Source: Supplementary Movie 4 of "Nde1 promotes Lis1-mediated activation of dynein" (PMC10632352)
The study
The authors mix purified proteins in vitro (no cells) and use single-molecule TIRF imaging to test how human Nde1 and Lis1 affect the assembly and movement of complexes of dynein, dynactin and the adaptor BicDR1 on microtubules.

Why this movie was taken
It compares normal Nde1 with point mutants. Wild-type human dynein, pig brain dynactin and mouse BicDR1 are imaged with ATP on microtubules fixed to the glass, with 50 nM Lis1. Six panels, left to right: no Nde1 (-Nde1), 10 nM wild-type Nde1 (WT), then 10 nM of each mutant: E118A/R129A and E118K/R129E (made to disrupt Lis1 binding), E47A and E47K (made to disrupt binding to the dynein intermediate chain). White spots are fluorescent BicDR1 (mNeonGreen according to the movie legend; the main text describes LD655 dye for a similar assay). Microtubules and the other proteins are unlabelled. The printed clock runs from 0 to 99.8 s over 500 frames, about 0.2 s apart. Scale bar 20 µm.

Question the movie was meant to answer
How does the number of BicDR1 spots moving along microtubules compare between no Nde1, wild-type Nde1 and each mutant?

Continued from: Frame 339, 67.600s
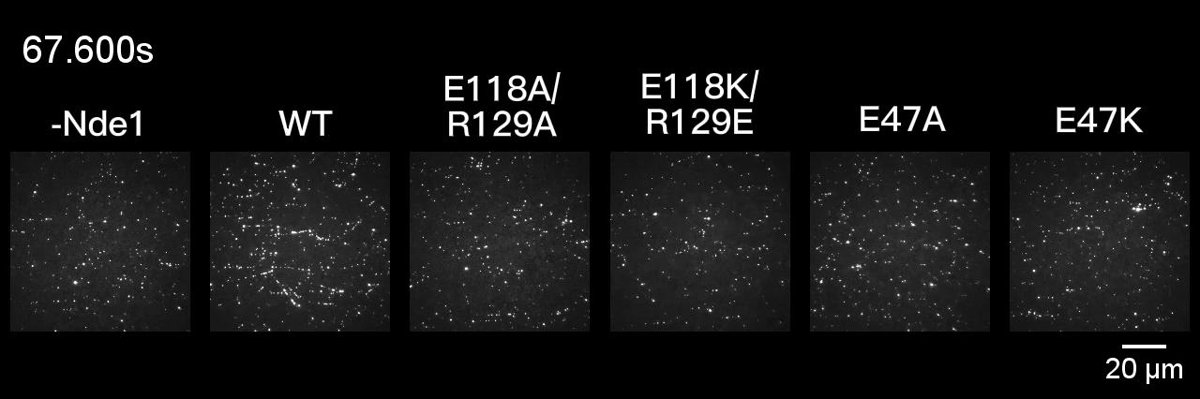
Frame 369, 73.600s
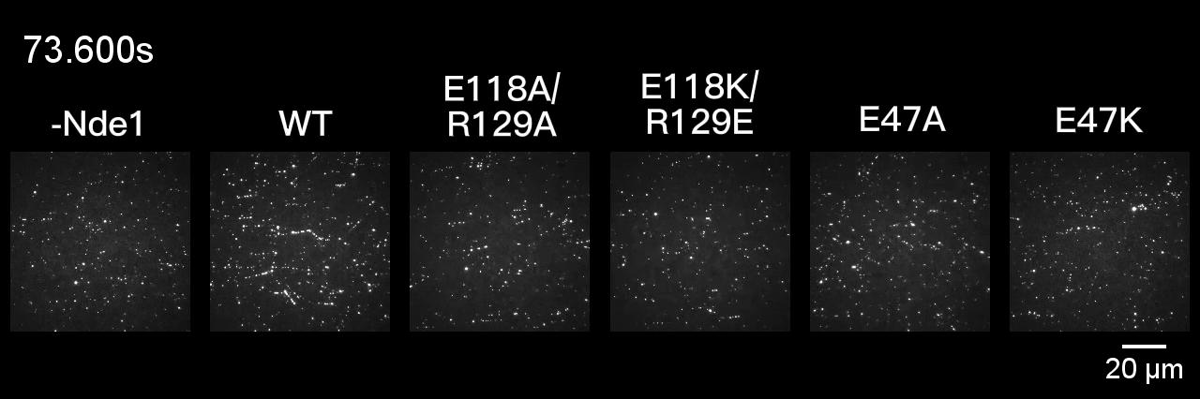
Within the E47K cluster, the bright core has slid about 4-5 µm and nearly fused with the neighbouring bright spot, which has not moved. This slow, one-way gathering probably brings complexes to the same end of a microtubule or short bundle, where they stall together.

With wild-type Nde1, the first complex on the left-hand track nears the junction after about 13 µm, and its follower covers 6 µm at 1.1 µm/s. On the side track another runs at 1.3 µm/s toward the crowded end. The long oblique track keeps a dense stretch near its lower end, and the central row stays almost continuous, so crowding is heaviest where runs finish.

Without Nde1, a slow complex ends a run of 11-12 µm that took about 37 s, at 0.3 µm/s, so even slow complexes can be very processive.

E118A/R129A starts a run at 1.1 µm/s, and E47A and E118K/R129E complexes walk at 0.6-0.8 µm/s. Speeds overlap between chambers; the heavier traffic is what sets wild type apart.

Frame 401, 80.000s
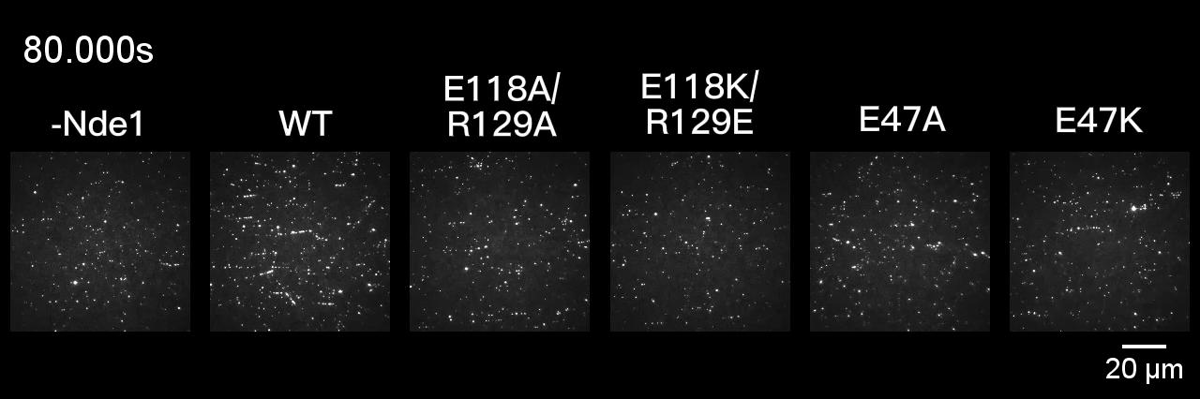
Without Nde1, Lis1-supported complexes still complete long runs. On the lower edge track one finishes about 10 µm at 0.7 µm/s, in the direction every earlier runner took there. On a short row near the opposite part of the edge, one bead creeps about 2.5 µm outward at 0.3 µm/s. Those are only a few runners at a time in a field of mostly parked spots.

With wild-type Nde1, a complex walks along the long oblique track toward its lower end at 0.7 µm/s, while the shorter track beside it falls to its lowest load so far. The central row stays full. Loss from one microtubule is thus offset by arrivals on others.

The mutants keep moving at similar speeds: E47K complexes cover 5-8 µm at 0.7-0.8 µm/s away from the cluster, which now has one dominant bright spot; an E118K/R129E complex walks about 6 µm; an E47A complex covers 5 µm; and E118A/R129A starts a run at 1 µm/s. A bright E47A complex also sits on the oblique track at one edge.

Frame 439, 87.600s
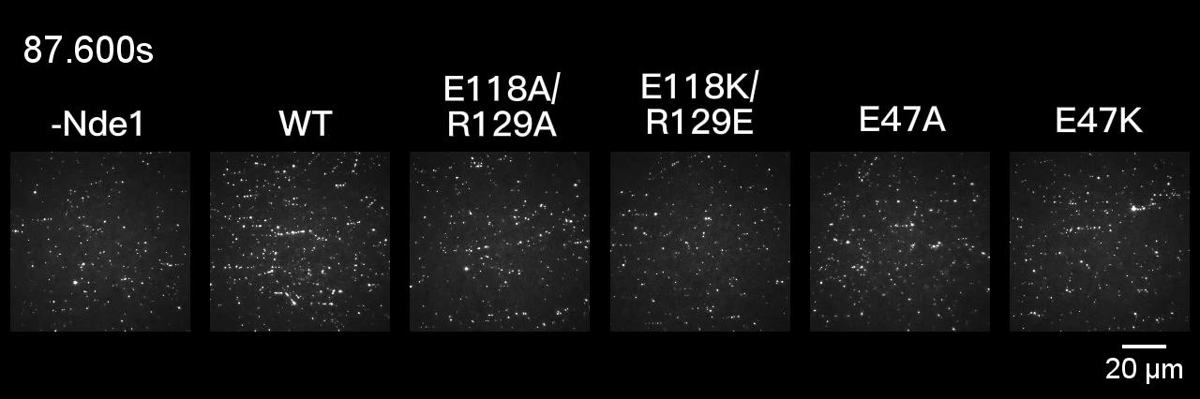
Without Nde1, complexes still start runs this late. In the upper half one brightens beside a long-parked spot at about 81 s and walks about 6 µm at 0.8 µm/s by 87.6 s, leaving the parked spot behind. On the edge row, in contrast, a bright spot appears abruptly at about 83 s and stays, too suddenly for complexes to have gathered there by walking; a landing of a bright complex or aggregate is more likely.

With wild-type Nde1, a complex completes 8 µm along the left-hand track and reaches the junction at 0.9 µm/s, and another runs down the short oblique track at 1.1 µm/s. The long oblique track keeps most of its BicDR1, mainly in its lower part, so the system remains well supplied.

E118A/R129A shows an 8 µm run on one row and another complex that has covered about 6 µm at 1 µm/s. E118K/R129E and E47K complexes cover 6-7 µm at about 0.8 µm/s. Neither contact is strictly needed for a complex to form and walk.

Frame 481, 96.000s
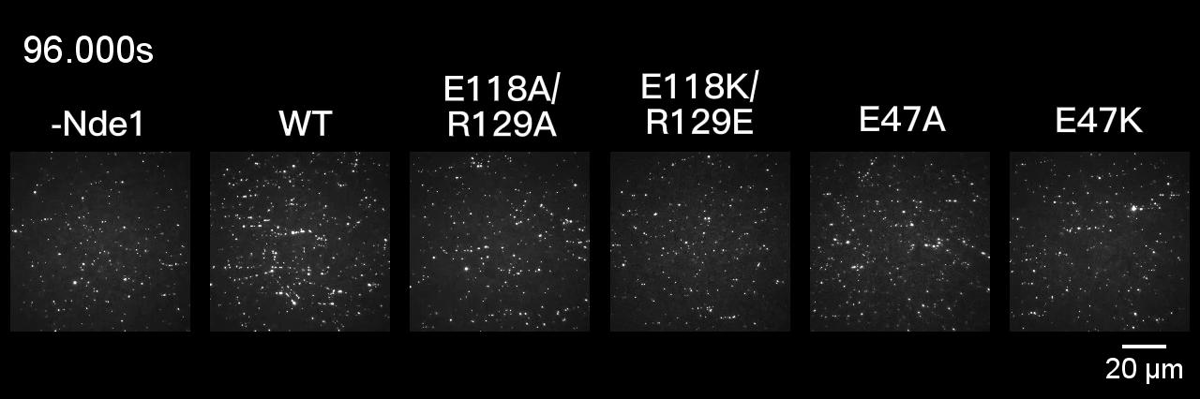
Complexes keep assembling and walking late in the recording, so ATP and motor activity have not run down. Without Nde1, the upper complex ends its run after about 8.5 µm, and on the lower edge track two complexes follow one another in the usual direction at 0.6-0.75 µm/s. The brightest BicDR1 in the upper half never moves.

With wild-type Nde1, the central row loses little and still carries its brightest spots, while a complex walks about 6 µm toward the junction along the left-hand track at 0.8 µm/s and others move on rows elsewhere. Loading is therefore still balanced by supply.

On one E118A/R129A row, a second complex follows the first in the same direction at about 0.7 µm/s. An E118K/R129E complex covers about 6 µm at 0.9 µm/s, an E47K complex 7 µm at 1.15 µm/s, and E47A complexes walk at about 0.8 µm/s. These mutants make active complexes, but fewer run at any moment than with wild-type Nde1.

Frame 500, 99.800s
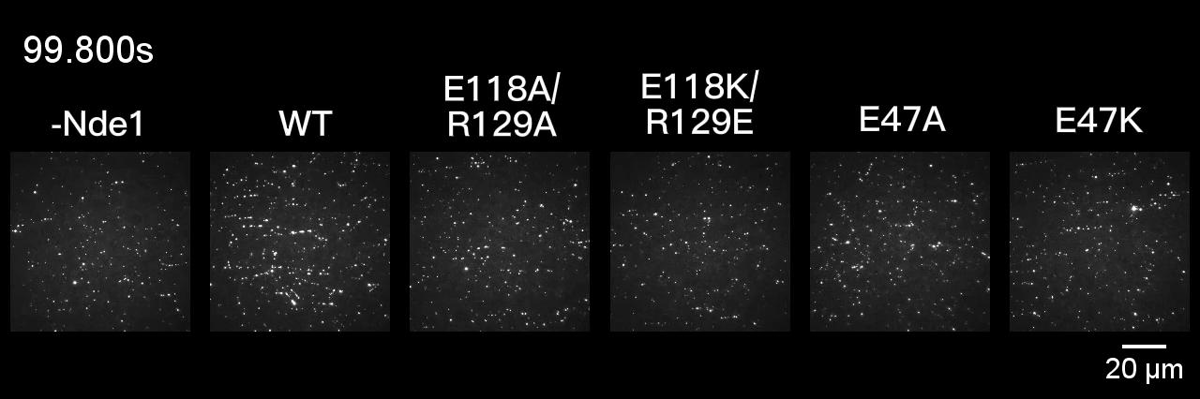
BicDR1 still lands and leaves in the last seconds. Without Nde1, a bright spot in the upper half is present at 97 s and gone by 98.2 s, and by 98.6 s another sits about 2.7 µm away beside a fixed neighbour. Covering that gap would need more than 3 µm/s, well above the runs seen here, so departure and a separate landing are more likely than a run.

Over 100 s the ranking of the chambers holds. Wild-type Nde1 keeps about 290 BicDR1 spots in view, against about 175 without Nde1, about 200 with E118A/R129A, E47A and E47K, and about 165 with E118K/R129E. Runs rank similarly: about twice as many of at least 2 µm are resolved with wild type as without Nde1, and crowding hides a larger share of them in wild type. The mutants lie between. Their median speed, about 0.6 µm/s, is the same in every chamber, so Nde1 mainly raises how many complexes become active, as expected if it needs both grips to help Lis1 open and load dynein.

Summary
Dynein alone is largely autoinhibited, with its two motor domains locked together in the phi form [PMC5473941], and walks processively after joining dynactin and an adaptor, here BicDR1. In other work, Lis1 is needed for active complexes to form [PMC10497415]; Nde1 probably helps by holding both Lis1 and the dynein intermediate chain. Only BicDR1 is visible, so a bound spot shows adaptor, and a spot that walks shows an active complex.

The reaction is under way at 0 s and stays near steady state to 99.8 s. Complexes walk in every chamber, for 2 to about 19 µm, mostly at 0.3-1.0 µm/s and occasionally 1.5 µm/s. On any one track nearly all go the same way, as a minus-end-directed motor should, and many stop at a bright spot at the track's end. Without Nde1 the runs are few but long, and some start from parked complexes, such as the 13 µm run that begins at 27 s. Wild-type Nde1 gives the heaviest traffic throughout, with neighbouring tracks filling and thinning independently. The mutants carry intermediate traffic.

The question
The movie answers this for wild type against the rest. Runs of at least 2 µm resolved in 100 s were about 95 without Nde1, 190 with wild type, 140 with E118A/R129A, 115 with E118K/R129E, 125 with E47A and 145 with E47K. Crowding hides about half of the runs with wild type, but only a quarter without Nde1 and about a third in the mutants. Allowing for that gives roughly 120, 425 (range 330-630) and 180-215 for each mutant. Wild-type Nde1 therefore raises the number of moving complexes about three- to fourfold, and the mutants lose most of that gain, as expected if Nde1 needs both contacts. A small residual gain in the mutants, and any difference among them, is within the uncertainty: there is one field per condition, and microtubules are unlabelled, so their number could differ. Median speed is about 0.6 µm/s in all chambers, so the effect is on how many complexes run and not on how fast they go.

A companion movie of the same study agrees: 20 nM Nde1 with 100 nM Lis1 gives about three times the BicDR1 spots of Lis1 alone, and 2,000 nM Nde1 removes the gain. With a mutant dynein (mtDDR) in another companion movie, 20 nM Nde1 gives no gain in bound spots; if that mutant is already open, Nde1 would act by helping dynein open.

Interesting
First, some BicDR1 parks for tens of seconds and then runs, as without Nde1 at 27 and 31 s. Dynactin-bound complexes could be waiting for Lis1 to leave, for a second dynein or for an obstacle to clear. I am confident of the departures but not the cause. Co-imaging labelled Lis1 and dynein would show what changes at departure.

Second, speeds differ several-fold on the same microtubule, as on the E118K/R129E row where a complex at 1.1 µm/s catches a slow, bright one at about 45 s. The number of dyneins per complex or a bound Lis1 could explain this; the track cannot. My confidence in the difference is high. Two-colour dynein would test the motor number.

Third, the brightest core of the E47K cluster, still for 56 s, then slides about 5 µm at 0.3 µm/s and fuses with its neighbour by about 75 s. It is probably a group of complexes, some active, and not stuck protein; other spots, such as the brightest without Nde1, never move and may be stuck. Labelled, polarity-marked microtubules and a no-ATP control would separate these.

